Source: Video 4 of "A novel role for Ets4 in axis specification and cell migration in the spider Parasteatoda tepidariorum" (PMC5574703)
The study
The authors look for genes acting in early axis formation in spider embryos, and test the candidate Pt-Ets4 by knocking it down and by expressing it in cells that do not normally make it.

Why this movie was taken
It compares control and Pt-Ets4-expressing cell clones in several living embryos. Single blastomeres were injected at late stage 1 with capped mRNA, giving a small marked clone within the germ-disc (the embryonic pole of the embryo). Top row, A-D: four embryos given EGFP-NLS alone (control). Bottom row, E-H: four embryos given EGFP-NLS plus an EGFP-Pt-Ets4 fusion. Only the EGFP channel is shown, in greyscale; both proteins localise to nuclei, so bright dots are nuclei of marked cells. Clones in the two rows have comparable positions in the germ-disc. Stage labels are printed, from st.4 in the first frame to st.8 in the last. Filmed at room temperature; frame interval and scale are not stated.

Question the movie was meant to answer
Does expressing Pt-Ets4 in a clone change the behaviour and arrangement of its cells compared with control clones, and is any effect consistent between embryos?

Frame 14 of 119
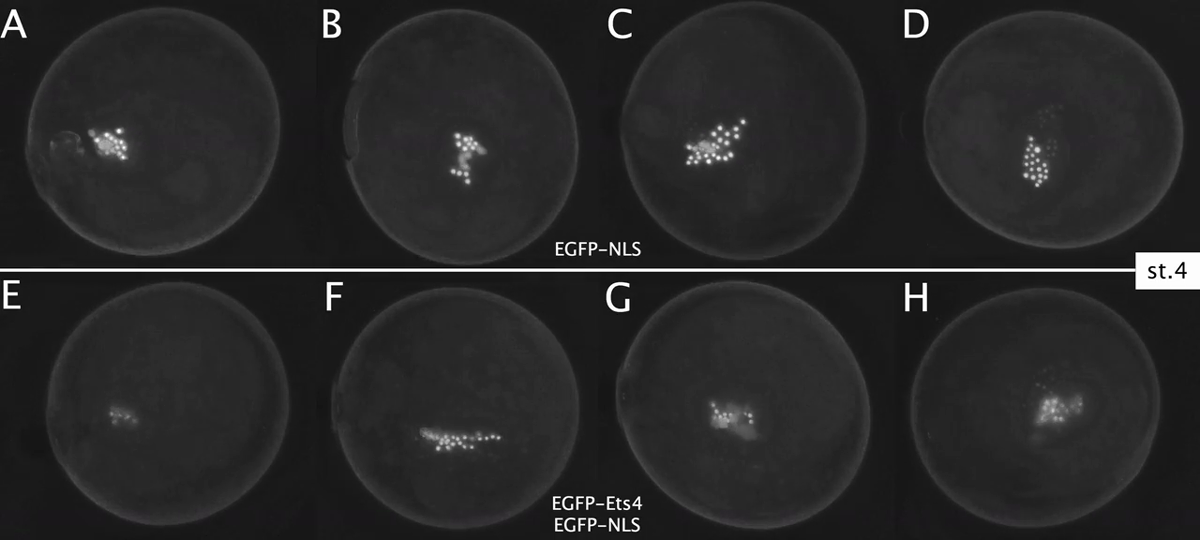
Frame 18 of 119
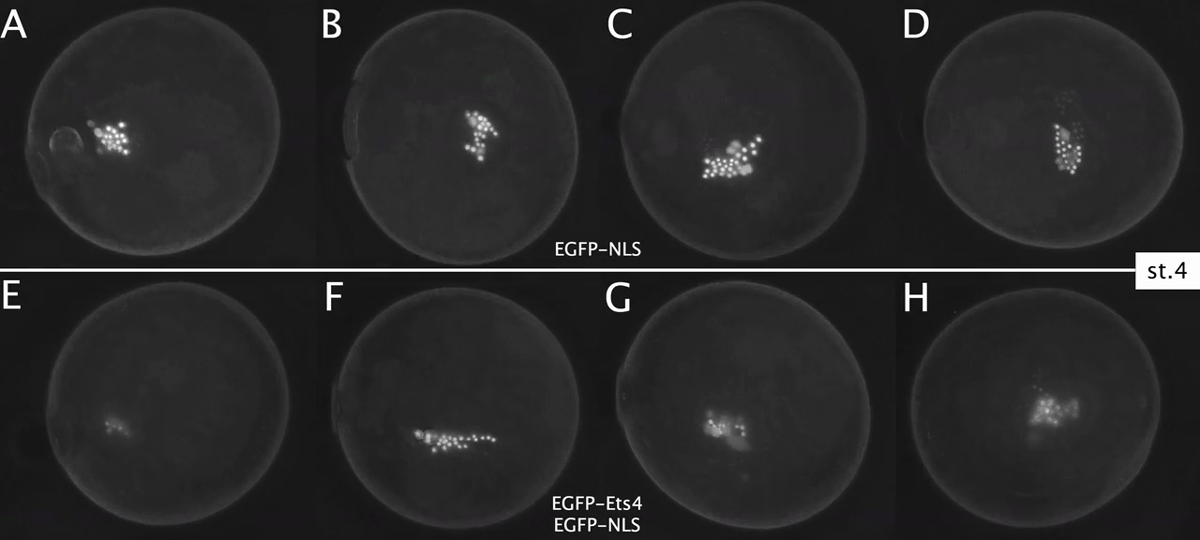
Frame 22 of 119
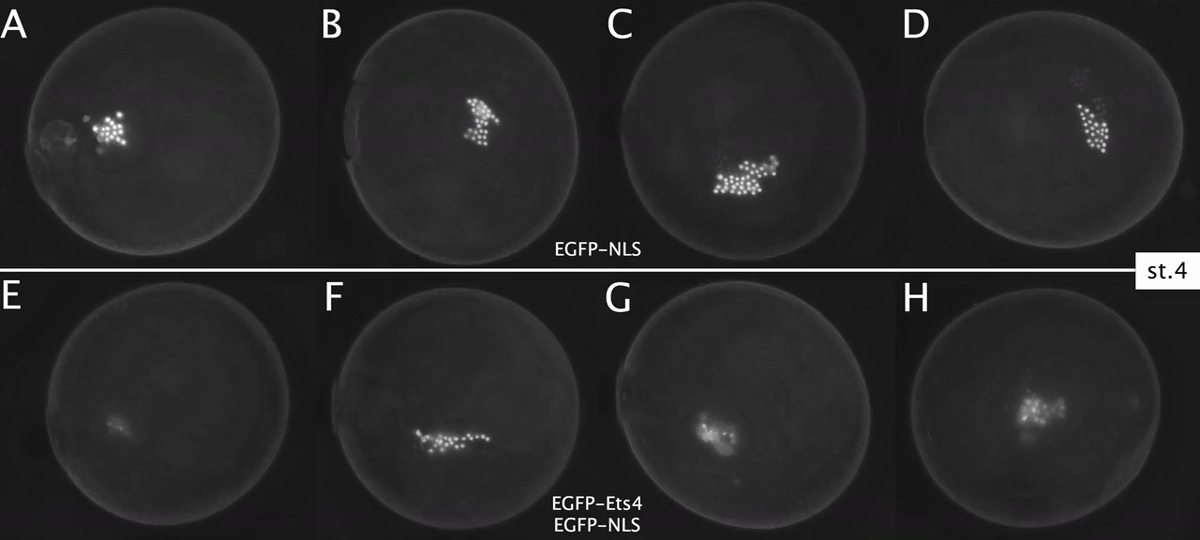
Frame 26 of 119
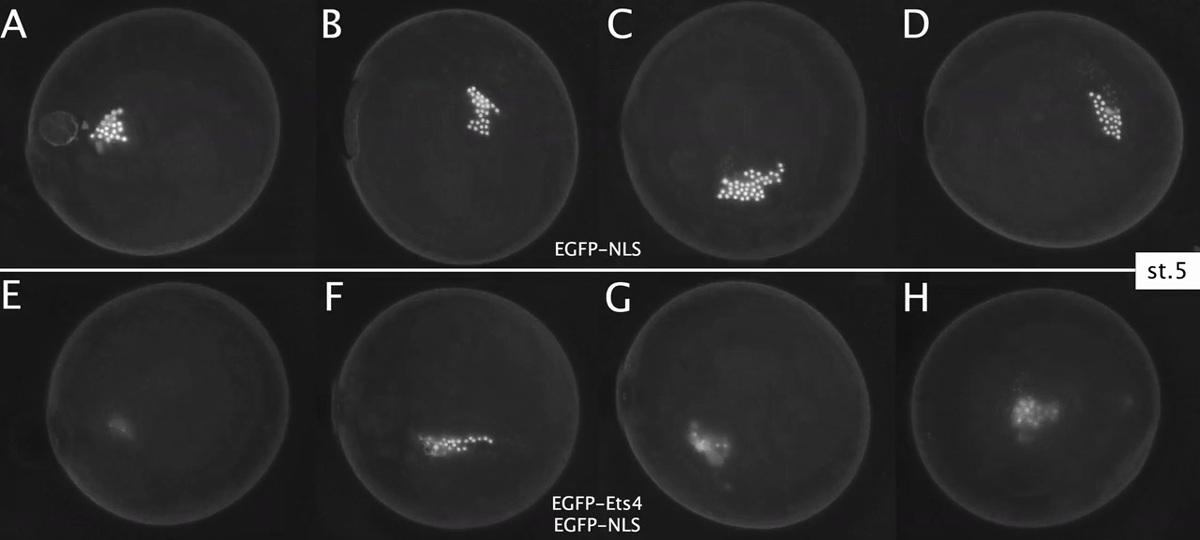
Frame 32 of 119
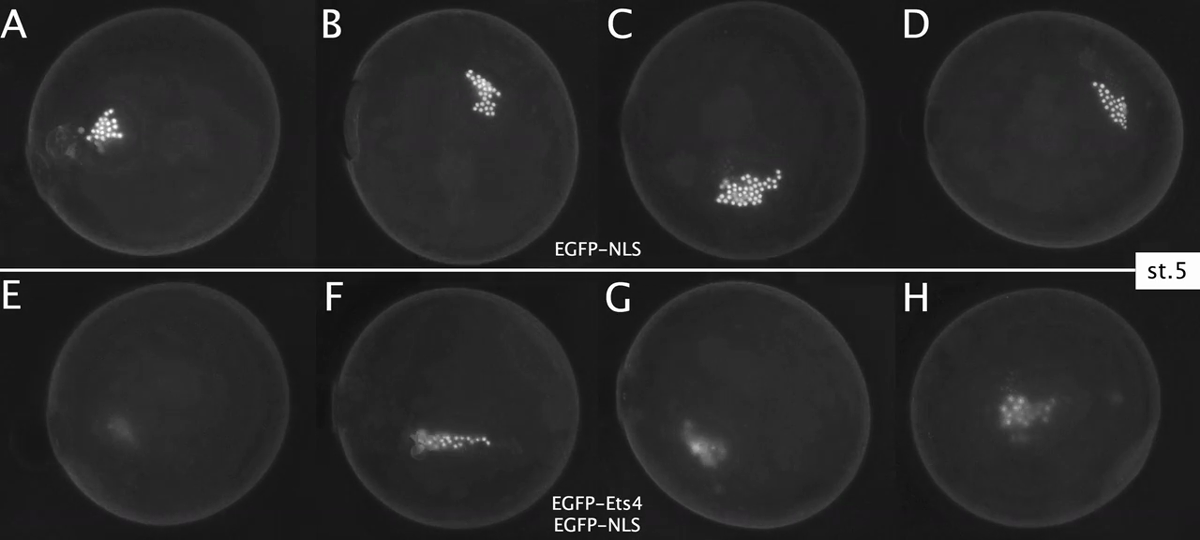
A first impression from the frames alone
Ets4 cells go through two phases: crowding and blurring first, then dispersal as separate nuclei. Frames: all four Ets4 clones first lose sharp nuclei and crowd (E, G, H by about frames 14-22; part of F from about 26), then spread into separate soft nuclei (H and F by about 44, all four by 60). All four control clones divide and deform but stay in close-packed patches. Inference: two separable steps, surface constriction and sinking followed by loss of mutual adhesion or gain of motility. The lag between them suggests that Ets4 does not simply dissolve adhesion at once, and that a second change (adhesion turnover, new targets, or arrival at a permissive sub-epithelial space) may be needed. Depth and adhesion are not shown.

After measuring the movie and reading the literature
Ets4 cells sink together first, then scatter
In all five filmed clones with marked nuclei, spider embryo cells forced to make the Ets4 protein first bunched and sank below the surface and only later scattered, as the original paper already reports.

Three things cannot be tested in these movies: depth of each nucleus, adhesion, and the cause of the delay. What can be tested is the order of events.

When some cells of a spider embryo's germ-disc make Pt-Ets4, they sink first and scatter later. This held in 4 of 4 Ets4 clones here and 0 of 4 controls, and in 1 of 1 Ets4 clone and 0 of 1 control in Video 3. Sharpness of the Ets4 nuclei falls 1.8- to 3.9-fold by frames 29-35, while controls hold or rise. Ets4 clones shrink by 16-27%, but controls shrink too, by 9-12%, so crowding alone is a difference of degree. By frame 60 the Ets4 clones are 1.6-2.2 times their minimum radius, controls about 1.1.

Sinking is supported independently: in Video 2 the membrane signal at the surface disappears in 3 of 3 Ets4 clones and persists in the control, and a fixed embryo shows the cells beneath the epithelium (Fig. 5E').

The interpretation is partly supported. Two steps are seen; loss of adhesion is inferred from nuclei. A lag does not prove a second molecular change. Two Ets4 targets, twist and hunchback, are already on at stage 4, so turning those on late is not the explanation; others are untested.

I ran one further test of the lag. In clone F the left end loses nuclear contrast by frame 23 and the right by 41, yet both reach 1.5 times their packed spacing or width within four frames of each other, at 55-61. That leans towards release by embryonic stage rather than a timer started by sinking. Against it: one clone, regions rather than tracked cells, debris at the left end, and mixed order at a lower threshold. In Video 3 the cumulus moves from about 10-12 hours, but Ets4 nuclei are clearly separate only from about 17 hours, so the coincidence is loose. Passive spreading as tissue rearranges is not excluded.

The source paper already states the sequence: delamination after germ-disc formation, then loss of contact and spreading when the cumulus starts to migrate, reproducible in Video 4. Native cumulus cells of other spiders also internalise before they disperse, and fly mesoderm separates invagination from later, FGF-dependent movement.

This is a confirmed but published finding. What is left is a small question: do late-sinking cells scatter on the embryo's clock? Clones that start Ets4 at different times, imaged in depth with a junction marker, would decide it.

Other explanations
1. Focus drift or optics only (about 0.03). For: widefield imaging, no z-stack. Against: controls do not lose LoG sharpness (0 of 4), F has sharp and soft nuclei in one frame, and Video 2 and Fig. 5E' show sinking independently.
2. Bleaching or dilution (about 0.03). For: peak intensity falls in E, G, H, and E's flux dips to about 0.7 of start at frames 21-33. Against: E's flux is back by frame 37-43, F and G are above their starting flux at 43, and nuclei become distinct again.
3. Fixed timer: scattering follows sinking after a set delay (about 0.25). For: across the four clones stage and elapsed time are confounded. Against: F's two ends (1 clone).
4. Passive spreading by tissue rearrangement or a permissive space under the disc (about 0.25, compatible with stage linkage). For: same timing as tissue movements. Against: controls spread only from about frame 87-105 (3 of 4; D never reaches 1.3x) and as coherent patches; but surface clones are an imperfect control for cells underneath. Not excluded.
5. Toxicity or cell death as main cause (about 0.05). For: debris and a compact fragment-like tip cluster in F; the paper says Ets4 cells stop dividing. Against: separate nuclei remain to stage 8 in all four clones; untagged Ets4 gives the same phenotype according to Methods.

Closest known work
Nearest, opened: PMC5574703 (source). Same sequence, stages and movie. Left over: numbers, plus the stage-versus-timer hint from one clone.
PMC4618530 (opened, passages): native cumulus cells of other spiders internalise first, migrate, and disperse in the deep layer after reaching the disc edge. Same order; differs in wild-type cells and in dispersal after migration.
PMC3634451 (opened, passages): in fly mesoderm invagination is independent of the FGF receptor Heartless while later collapse depends on FGF signalling; an established separation of the two steps. Different animal, no Ets4.
PMC10171865 (opened, passages): asynchronous constriction and ingression in mouse; like F's staggered sinking, no test of delayed scattering.
PMC7082966 (opened, passages): found only as citing the source paper.
PMC2043494 and PMC6609679 (abstracts only): Ets-1 in chick neural crest delamination; ectopic EMT force in fly.
The searches turned up no later test of the lag.

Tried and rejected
Thresholded area and flux were too noisy for onset times. DoG ratio alone was rejected as a blur measure because controls also decline. The automatic scatter onset for E (35) was replaced by inspection. Correlating sinking with scattering across four clones was not attempted: ranges are too narrow for n=4 and 2-frame sampling. Single-nucleus tracking through the blur was not attempted, since nuclei cannot be resolved there; the two-ends test is the substitute. Lag in hours was read only from Video 3. Video 1 was not opened (no clones).

